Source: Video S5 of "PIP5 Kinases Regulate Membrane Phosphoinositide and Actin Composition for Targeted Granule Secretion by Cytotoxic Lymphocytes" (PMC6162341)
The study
The authors film living mouse cytotoxic T lymphocytes (CTLs, OT-I) meeting peptide-pulsed EL4 target cells, to follow membrane lipids, lipid kinases and actin at the contact (the immunological synapse).

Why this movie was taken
To examine membrane charge and PIP5Kβ, a kinase that makes PI(4,5)P2. The file seems to join three clips of different cells. Green should be, in order: EGFP-Kras+8, a probe that binds negatively charged membrane; then PIP5Kβ-EGFP with positively charged activation-loop residues changed to asparagine (KR_N); then to alanine (KR_A). The joining and clip order are inferred from the captions and the end frames. Red is Lifeact (F-actin) in the CTL; blue is Farnesyl-5-TagBFP2 in the targets. Panels, left to right: merge, green, red. Spinning-disc confocal, stacks about every 12 s at 37°C; the figure stills are single slices. The clock appears to be min:s and probably restarts with each clip. Scale bar 3 µm.

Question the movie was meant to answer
Where in the CTL is each green protein, and does its distribution, or that of F-actin, change at the contact with a target, and when?

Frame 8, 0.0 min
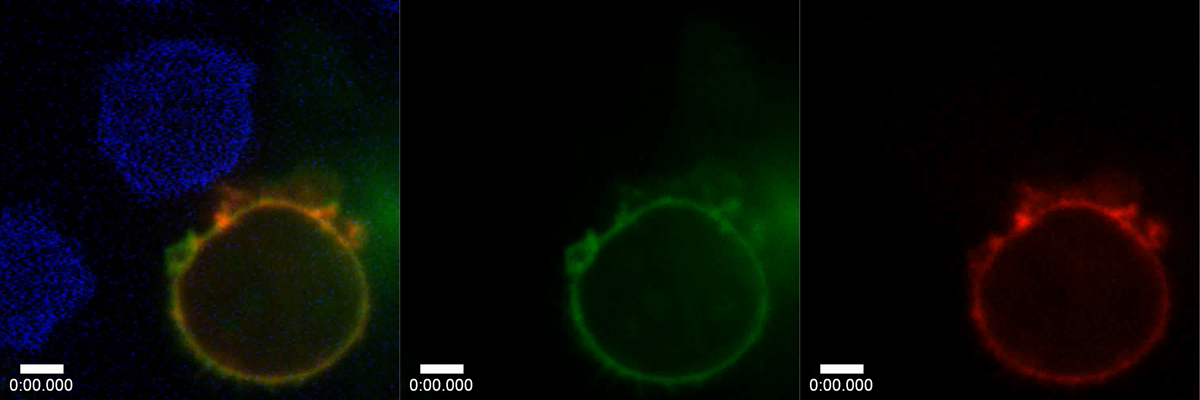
A cytotoxic T lymphocyte (CTL) kills by pressing a synapse onto a target that displays its peptide. In other work, T-cell receptor signalling there activates phospholipase Cγ, which consumes PI(4,5)P2. Actin is then cleared from the centre of the contact, where lytic granules can dock (PMC4448150). The inner leaflet owes much of its negative charge to phosphatidylserine and phosphoinositides, and this charge holds polybasic proteins, probably including PIP5Kβ, the kinase that makes PI(4,5)P2. The experiment asks whether the synapse loses enough charge to release such proteins, and whether PIP5Kβ needs its positive residues to stay on the membrane.

Here the CTL appears to be still searching, with no flattened synapse. The charge probe, named on the opening card as EGFP-Kras+8, outlines the whole plasma membrane at about twice the level of the interior, so the inner leaflet is negatively charged all round. F-actin lines the same cortex but is already polarised: Lifeact is brightest in ruffles on the side facing the nearest EL4 target, where protrusions reach toward it or may just touch it. One protrusion beside these carries plenty of probe but less Lifeact, perhaps a bleb or folded membrane. Probe loss at a later contact can be judged against this continuous rim.

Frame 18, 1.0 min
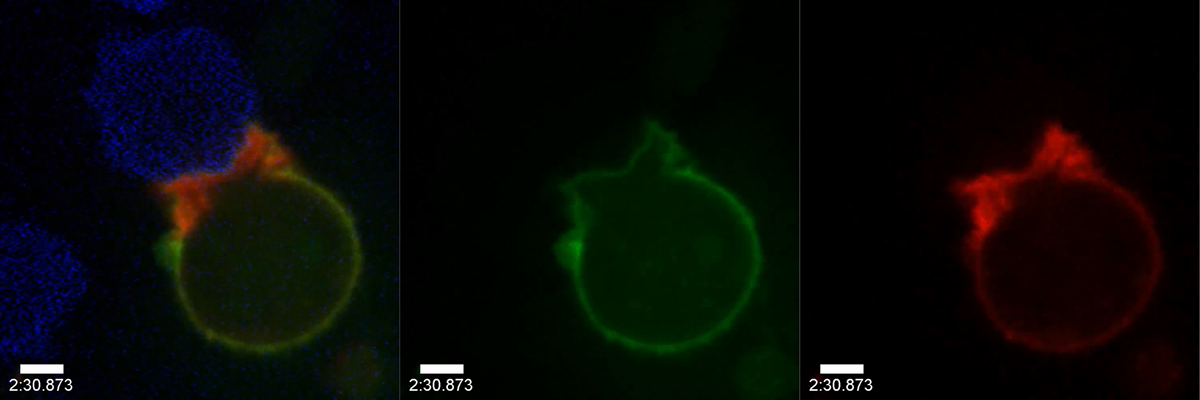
The CTL has caught the target and turned its ruffles into a synapse, and it begins to thin F-actin at the centre. By 0:50 on the clock the scattered ruffles have gathered into one Lifeact-rich sheet against the EL4 cell, probably through receptor- and integrin-driven Arp2/3 branching. By 1:15 it spans the contact and a spike runs along the target's flank. From 1:40 Lifeact narrows in the middle, and by 2:30 two thick actin masses flank a thin line, the cross-section expected of a forming peripheral ring. That line still holds at least twice the Lifeact of the free cortex, so the centre is not yet clear.

The target-facing membrane carries little charge probe from the time it forms: at 1:15 its line rises only about 0.3 as far above the cytosol as the free rim does. Free edges of the same thin protrusion are equally dim then, so sheet geometry or new membrane could explain this. By 2:05-2:30 those edges have brightened to about 0.5-0.8, perhaps helped by folds, while the contact stays near 0.4. A local deficit of inner-leaflet charge, perhaps as PI(4,5)P2 is consumed, therefore shows only as actin thins. The free rim stays steady, so this is not bleaching.

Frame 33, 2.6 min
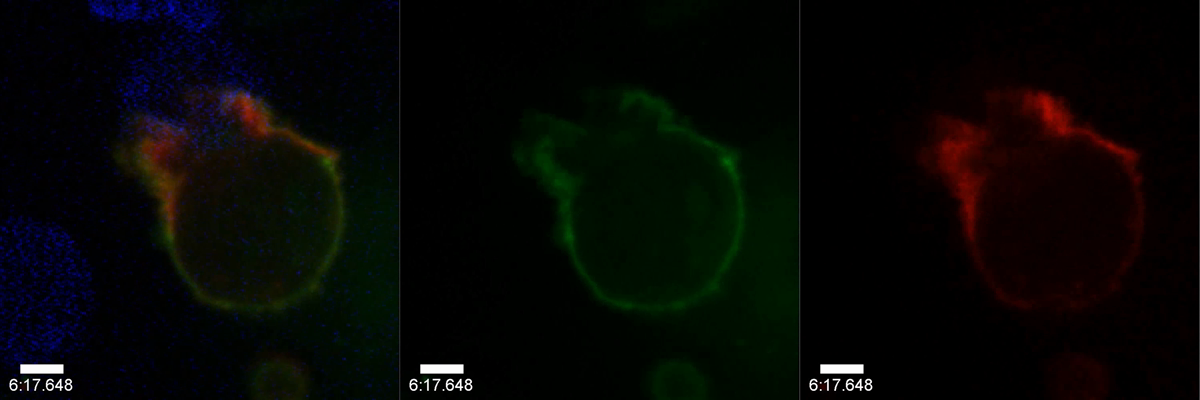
The CTL completes clearance of F-actin from the synapse centre and then holds the cleared zone for about three minutes. The thin Lifeact line left at 2:30 breaks at 2:56 and by 3:21 its weakest part is close to free-cortex level. A weak haze crosses the contact at 3:46-4:11, probably the ring wall cut obliquely as the cells tilt, and by 5:52 the gap is wide and dark. Actin persists in two arms cupping the target, and spreads as a band along one shoulder of the CTL.

The charge probe disappears from the same central membrane, but slightly later than the actin. Its line still runs along the whole contact at 2:56, covers only part of it at 3:21 and is gone at 3:46, while the free rim stays continuous and the arms keep some signal. The free rim does not dim until about 5:00, so bleaching cannot explain the local gap. Sustained phosphoinositide loss would fit, but the target starts to overlap the CTL in the slice at the same time, and an obliquely cut membrane would also look faint. The target's fading probably reflects focus and bleaching; it does not show killing.

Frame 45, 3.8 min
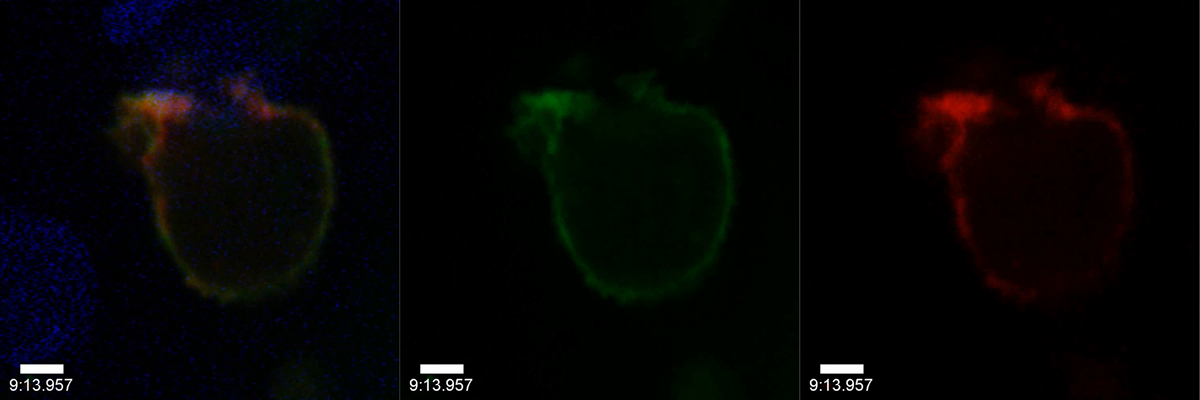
The CTL keeps its synapse open while remodelling the actin around it. The cleared centre has now lasted about six minutes. Both arms lean inward at 7:33-8:23, and weak Lifeact and probe nearly bridge the gap, but it is open again by 8:48-9:13. This is therefore not lasting actin recovery, which other work links to returning PI(4,5)P2 and the end of secretion; the ring wall drifting through the slice is a likely explanation.

The arm that ran down the CTL's flank shortens into a dense slab at the contact edge, and the opposite arm shrinks. The actin band along the shoulder thins and its sharp corner rounds off as the cell body lengthens, probably as cortical tension is redistributed.

The charge probe stays very weak across the centre but is strong in the slab, perhaps because membrane is folded there. By 9:13 a small membrane loop, possibly a bleb, bulges beside it. Granules are unlabelled, so secretion cannot be judged.

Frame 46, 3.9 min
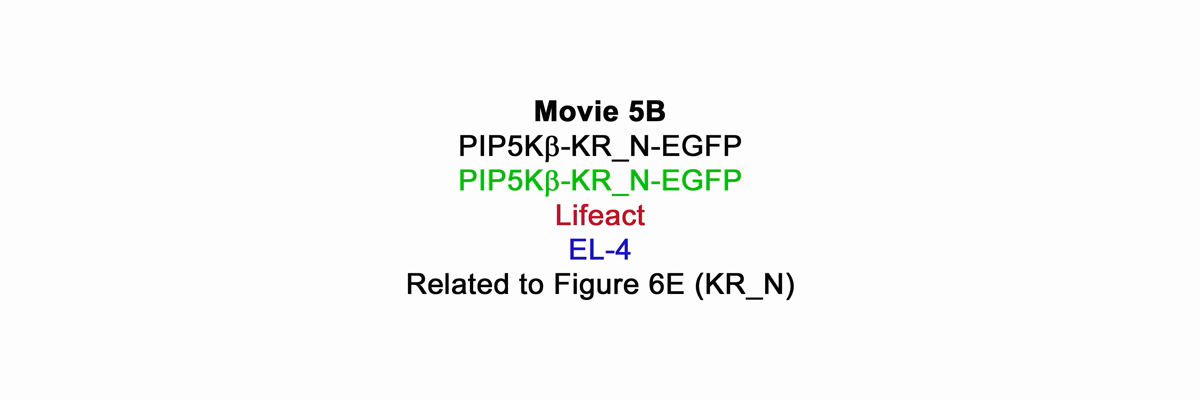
The first CTL is last seen at 9:13 with its synapse still open, the centre low in both F-actin and charge probe, so this movie does not show whether either returns. The title card now introduces a different CTL carrying PIP5Kβ-KR_N, which confirms the second clip.

The question moves from the membrane's charge to the kinase's. In another movie of this study, unmutated PIP5Kβ forms a sharp plasma-membrane rim in a CTL. In other work, the PIP5K activation loop helps the enzyme bind membrane and contact its lipid substrate (PMC6688827, simulations of PIP5K1A). Asparagine keeps the loop polar but removes its positive charge. If charge attraction holds PIP5Kβ at the inner leaflet, the mutant should fill the cytosol even before contact, with no rim to lose at the synapse. A persistent rim would point to other anchors. Actin could still clear normally, since the CTL presumably keeps its own PIP5Ks. Altered folding or substrate binding could also mislocalise the mutant.

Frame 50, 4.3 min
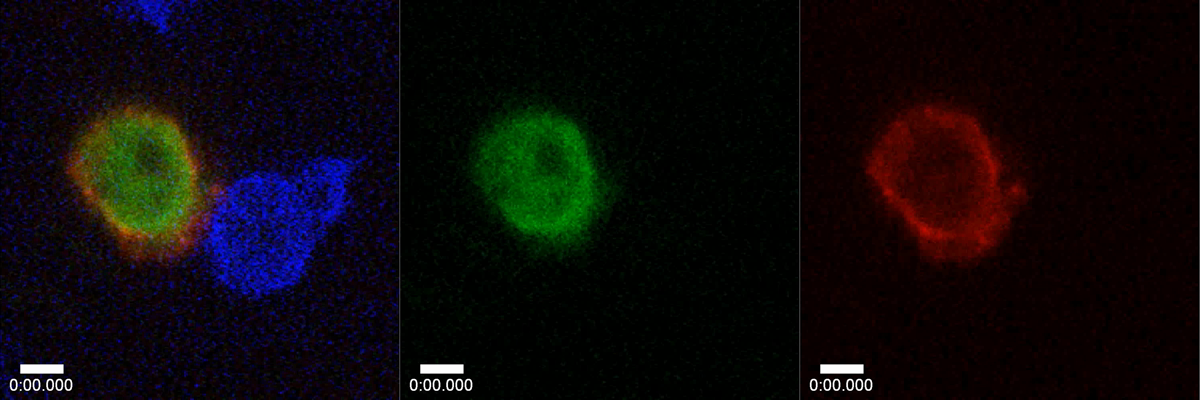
This CTL holds its mutant PIP5Kβ mostly inside the cell before any synapse has flattened, as expected if the activation loop's positive charge helps anchor the kinase to the inner leaflet. At 0:00 KR_N fills the interior, without the sharp rim that Kras+8 gave in the first CTL. Its signal falls where Lifeact outlines the cortex, so a strong kinase rim should have been visible. Unmutated PIP5Kβ, filmed in another movie of this study, gives a rim about four to five times brighter than the interior, which makes the contrast more telling. A weak membrane-bound fraction could still be hidden by the cytosolic signal. The round area with little KR_N, about 2-3 µm across, is probably an organelle or part of the nucleus.

The actin machinery looks competent: Lifeact-rich ruffles form on the side facing the EL4 cell, and one small protrusion appears to touch it. KR_N is sparse in these ruffles. Because it is already off the membrane, later synapse signalling should have little kinase to release.

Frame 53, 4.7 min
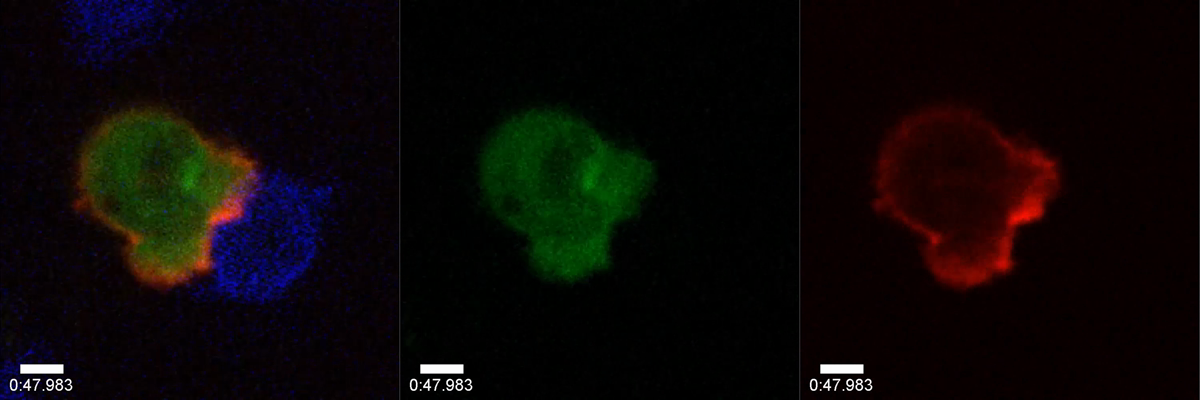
The CTL turns its ruffles into a broad synapse within 48 s, so losing the loop's positive charge has not stopped this cell, which presumably keeps its own PIP5Ks, from driving actin assembly. By 0:24 a Lifeact-edged sheet is pressed along the target, while an arc of the old cortex still separates part of it from the cell body. By 0:48 that arc has largely gone, probably dismantled as cytoplasm flows forward, and two lobes begin to cup the EL4 cell. F-actin is uneven but still lines much of the contact, strongest mid-contact, so there is no clear central clearance yet.

KR_N spreads into both lobes without outlining their membrane or concentrating at the contact, as a largely soluble protein would; its earlier scarcity in the ruffles probably reflected their thinness. A KR_N-rich spot sharpens inside the cell on the target-facing side, perhaps an organelle near the centrosome or Golgi, but neither is labelled, so polarisation remains a guess.

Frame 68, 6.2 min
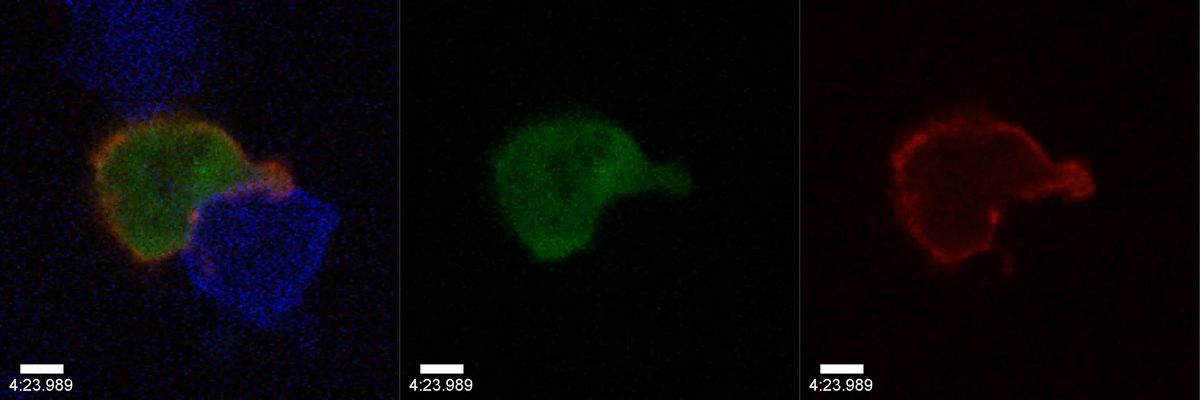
The CTL wraps around its target and thins F-actin across the middle of the synapse, so a kinase that stays mostly off the membrane does not prevent actin clearance here. By 2:00 the contact has become a cup with Lifeact massed in two arms. At 2:48 only a thin line joins the lower arm to a dense patch on the upper one. That patch fades through 3:36, and by 4:24 a gap beside a small Lifeact spot breaks the line. This is slower and less tidy than in the first CTL, but one cell cannot tie that to KR_N, and the target's changed outline at 4:24 suggests the slice has shifted.

The lower lobe narrows to a finger and largely withdraws, while the upper arm thins into a stalk with an actin-rich tip, probably still adhering to the target.

KR_N stays cytosolic, filling the cup up to the contact with no clear rim gained or lost. Its internal spot sits behind the synapse until about 3:36, then fades, perhaps leaving focus. Overall dimming probably includes bleaching.

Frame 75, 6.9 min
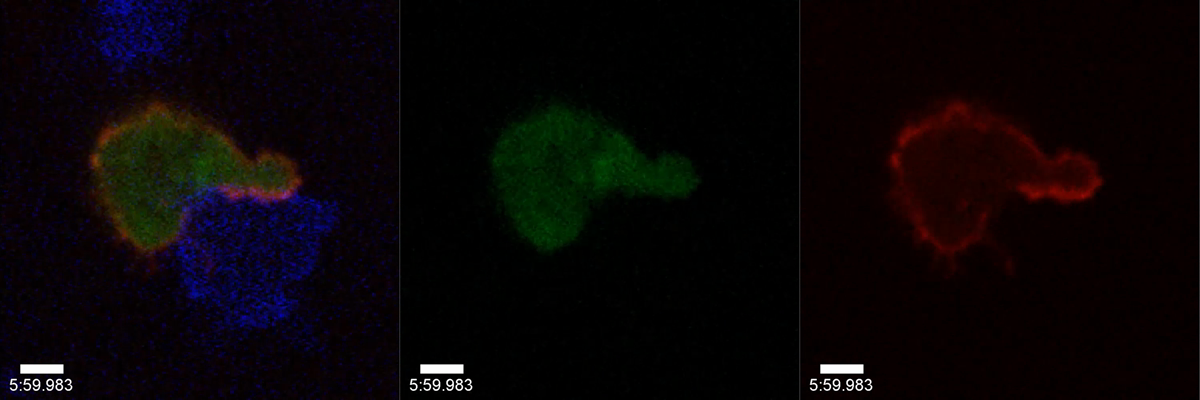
The CTL keeps its synapse open and deepens the clearance: a gap roughly 2 µm wide, between the cell body and the base of the attached arm, falls from about 0.4 of free-cortex Lifeact at 4:24 to almost nothing above cytosol by 5:36-5:59. The small Lifeact spot beside it fades to free-cortex level by about 5:36, so the rest of the body's contact is no richer in F-actin than the unengaged cortex. Because the opening persists over several time points, my earlier concern that it came from a shifted slice now carries less weight.

The upper arm stays attached. Its tip swells into a cytoplasm-filled knob, and Lifeact concentrates along its target-facing underside, at about twice free-cortex level, so actin is probably being retained or assembled at the synapse edge where adhesion continues. A faint Lifeact strand also stays on the target where the lower lobe withdrew, perhaps a retraction remnant.

KR_N flows into the knob without outlining it, and no rim appears at the cleared membrane, so it remains largely cytosolic. A diffuse KR_N-rich patch persists behind the contact, so the internal spot I described as fading may only have blurred. The target's outline grows irregular, with a small lower bulge, but without a death marker this does not establish killing.

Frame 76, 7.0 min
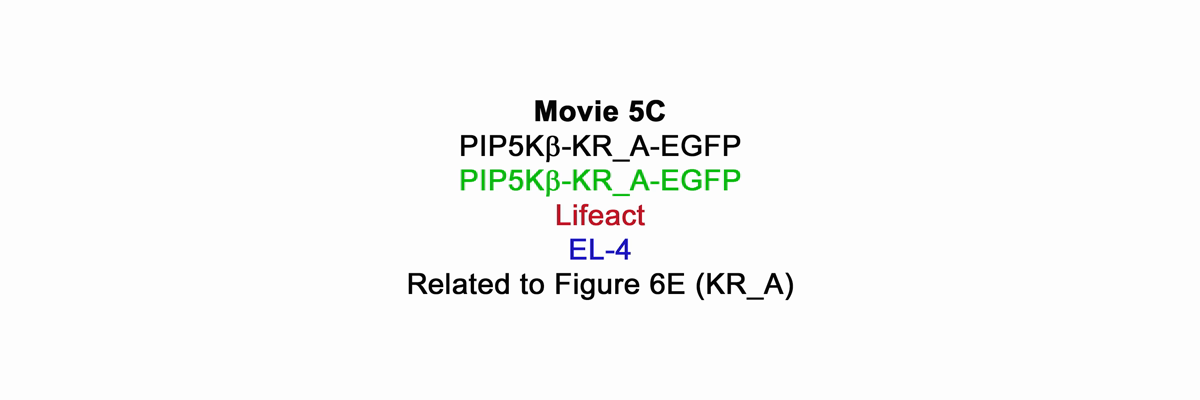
The KR_N cell is last seen at 5:59 with its synapse still open: a narrow stretch of membrane between the cell body and the attached arm has almost no F-actin, Lifeact lines the target-facing underside of the attached knob, and the kinase remains cytosolic with no clear rim. Whether actin later returns is therefore unknown. The title card now introduces PIP5Kβ-KR_A, confirming the third clip.

Alanine tests whether the mislocalisation comes from lost charge or from asparagine itself. In other work, an isolated PIP5K activation-loop peptide folded into an amphipathic helix in lipid-like micelles, though this has not been shown for the whole enzyme on a membrane (discussed in PMC6688827). Asparagine tends to weaken helices, whereas alanine favours them and is less polar. If KR_A is also cytosolic before contact, loss of positive charge becomes the likelier cause; a persistent rim would suggest that helix structure or hydrophobic contacts can hold the kinase. Even matching results could reflect lost recognition of specific lipids rather than of charge alone: in simulations PIP5K1A did not bind anionic membranes lacking phosphoinositides (PMC6688827).

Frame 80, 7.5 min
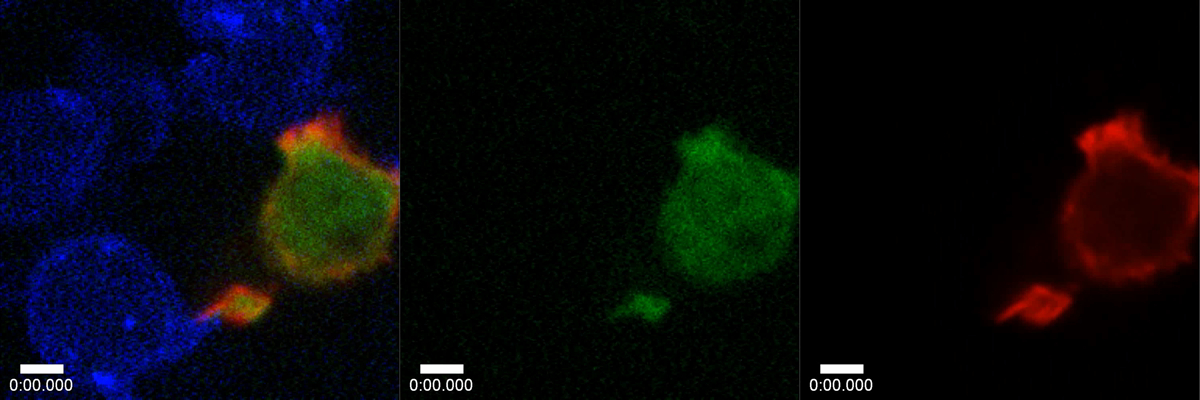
This CTL also holds its mutant kinase mostly inside the cell before a broad synapse forms. KR_A fills the body almost evenly, with a few darker patches that are probably organelles, and shows no sharp rim where Lifeact traces a continuous cortex. Alanine and asparagine, which should affect a helix differently, therefore give the same result in these two cells. That makes loss of positive charge the likelier cause, though impaired recognition of specific lipids remains possible, and a weak membrane-bound fraction could be hidden.

The CTL is already probing on two sides. Lifeact-rich ruffles, with KR_A-containing cytoplasm at their base, rise toward one EL4 cell. A separate-looking piece with an actin-rich edge and a KR_A-filled core meets another EL4 cell at its tapered tip. The piece is probably a protrusion joined to this CTL outside the slice, though it could belong to a second CTL. The taper may mean that adhesion is pulling on the target, but no flattened synapse is visible yet.

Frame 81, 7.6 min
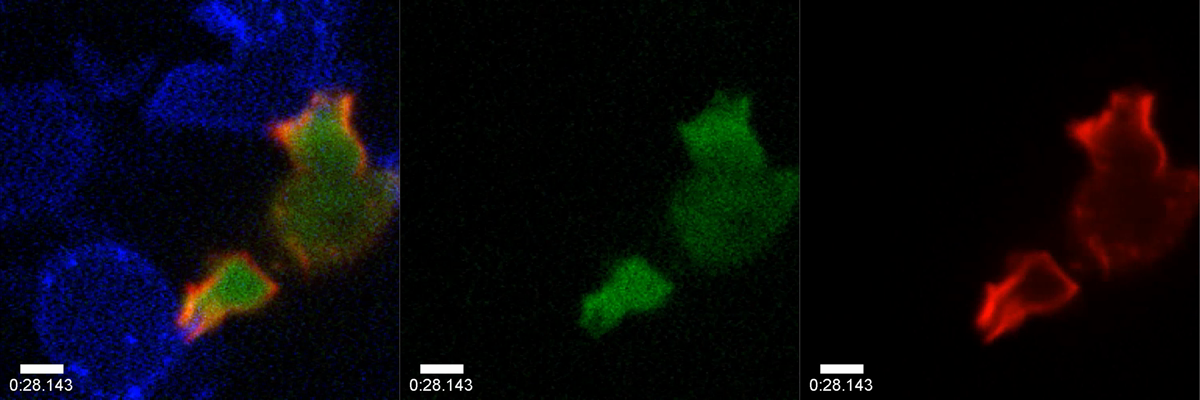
The CTL pushes cytoplasm into both actin-led fronts within about 28 s, so the alanine mutant has not stopped this cell's early response to targets. The ruffles facing the upper EL4 cell become a thick neck, with Lifeact along its flanks and at two leading corners. Branched actin assembly probably drives the advance. Lifeact weakens around the rounded body, perhaps as actin is redistributed, though a shifted slice could do the same.

The lower piece enlarges into an actin-bounded lobe and presses a broader, Lifeact-rich front against its EL4 cell, whose taper is no longer visible. A few weak Lifeact spots lie between lobe and body, but no continuous bridge is seen, so a second CTL remains possible. Neither contact shows clear central actin clearance yet.

KR_A fills both fronts more strongly than the body, without a rim, as expected for a largely soluble protein in nucleus-free cytoplasm.

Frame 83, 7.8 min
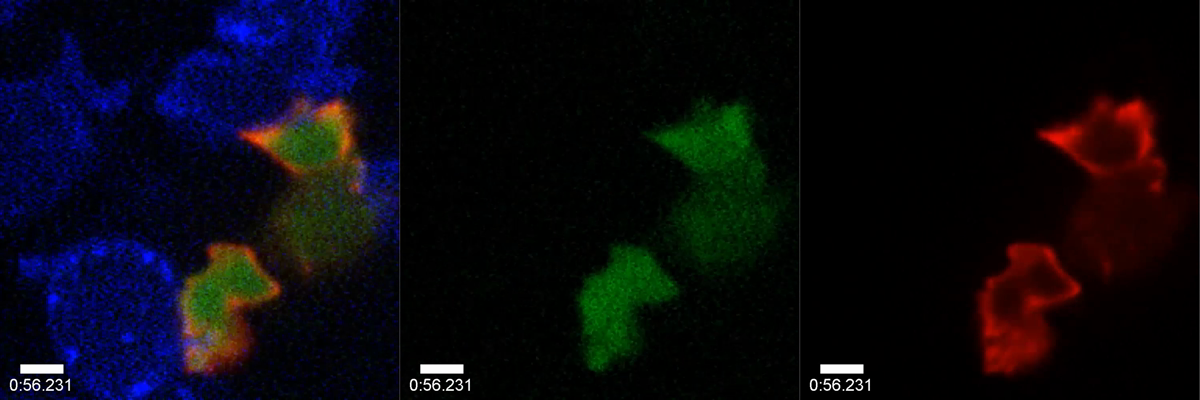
The CTL spreads its lower lobe along the EL4 cell's flank within about 28 s, turning a narrow point of contact into a broad early synapse. The dense Lifeact streaks at the front open into a thinner line along the target, and a ruffled, actin-rich sheet extends from its lower end, probably as Arp2/3-driven growth carries the edge outward. F-actin still lines the contact, so thinning has perhaps begun but the centre is not clear.

The upper front also reshapes, drawing out a pointed, Lifeact-rich tip beside its target. A Lifeact arc now partly separates this front from the rounded body, whose cortex has become faint and blurred. The body is probably leaving focus, but the arc makes my description of a continuous neck less secure, and a separate or overlapping CTL is possible.

KR_A flows into the spreading lobe and stays cytosolic, without a rim or a selective change at either contact.

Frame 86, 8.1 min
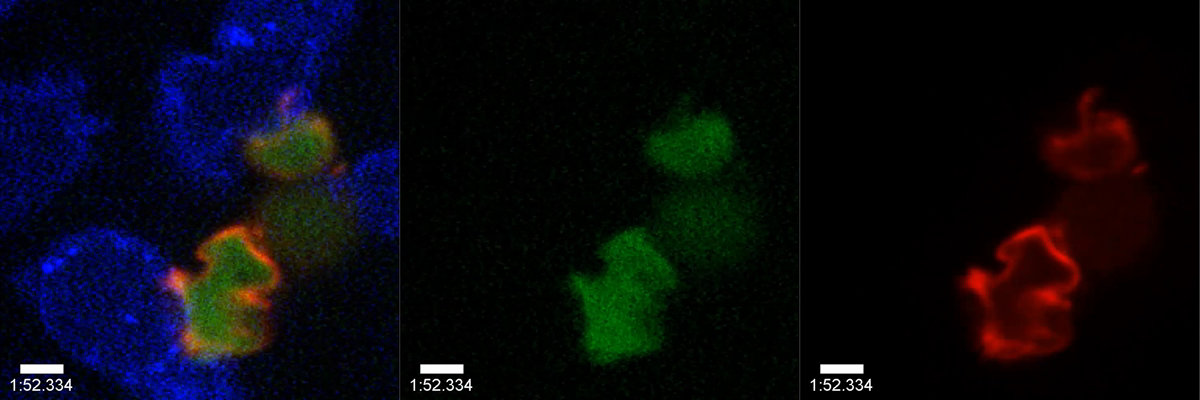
The CTL consolidates its lower contact into a broad synapse and begins moving F-actin toward the edges. At 1:24 Lifeact still forms a nearly continuous line along the EL4 cell. By 1:52 it masses at the upper corner of the contact and along the lower border, with a thinner line between. This resembles early clearance, but the middle is not empty. KR_A-containing cytoplasm fills what was a ruffled sheet, widening the lobe behind the contact, while an internal Lifeact streak probably marks a membrane fold.

The upper front pulls in its pointed tip, becomes concave against its target and keeps a thin, hooked actin protrusion. Its Lifeact dims, through actin loss or a focus shift. The rounded body now lies against the lower lobe, while a faint gap separates it from the upper front, so which pieces belong to one CTL remains unresolved.

KR_A reaches both contacts without a rim or local loss, so it remains mostly cytosolic as the synapse matures.

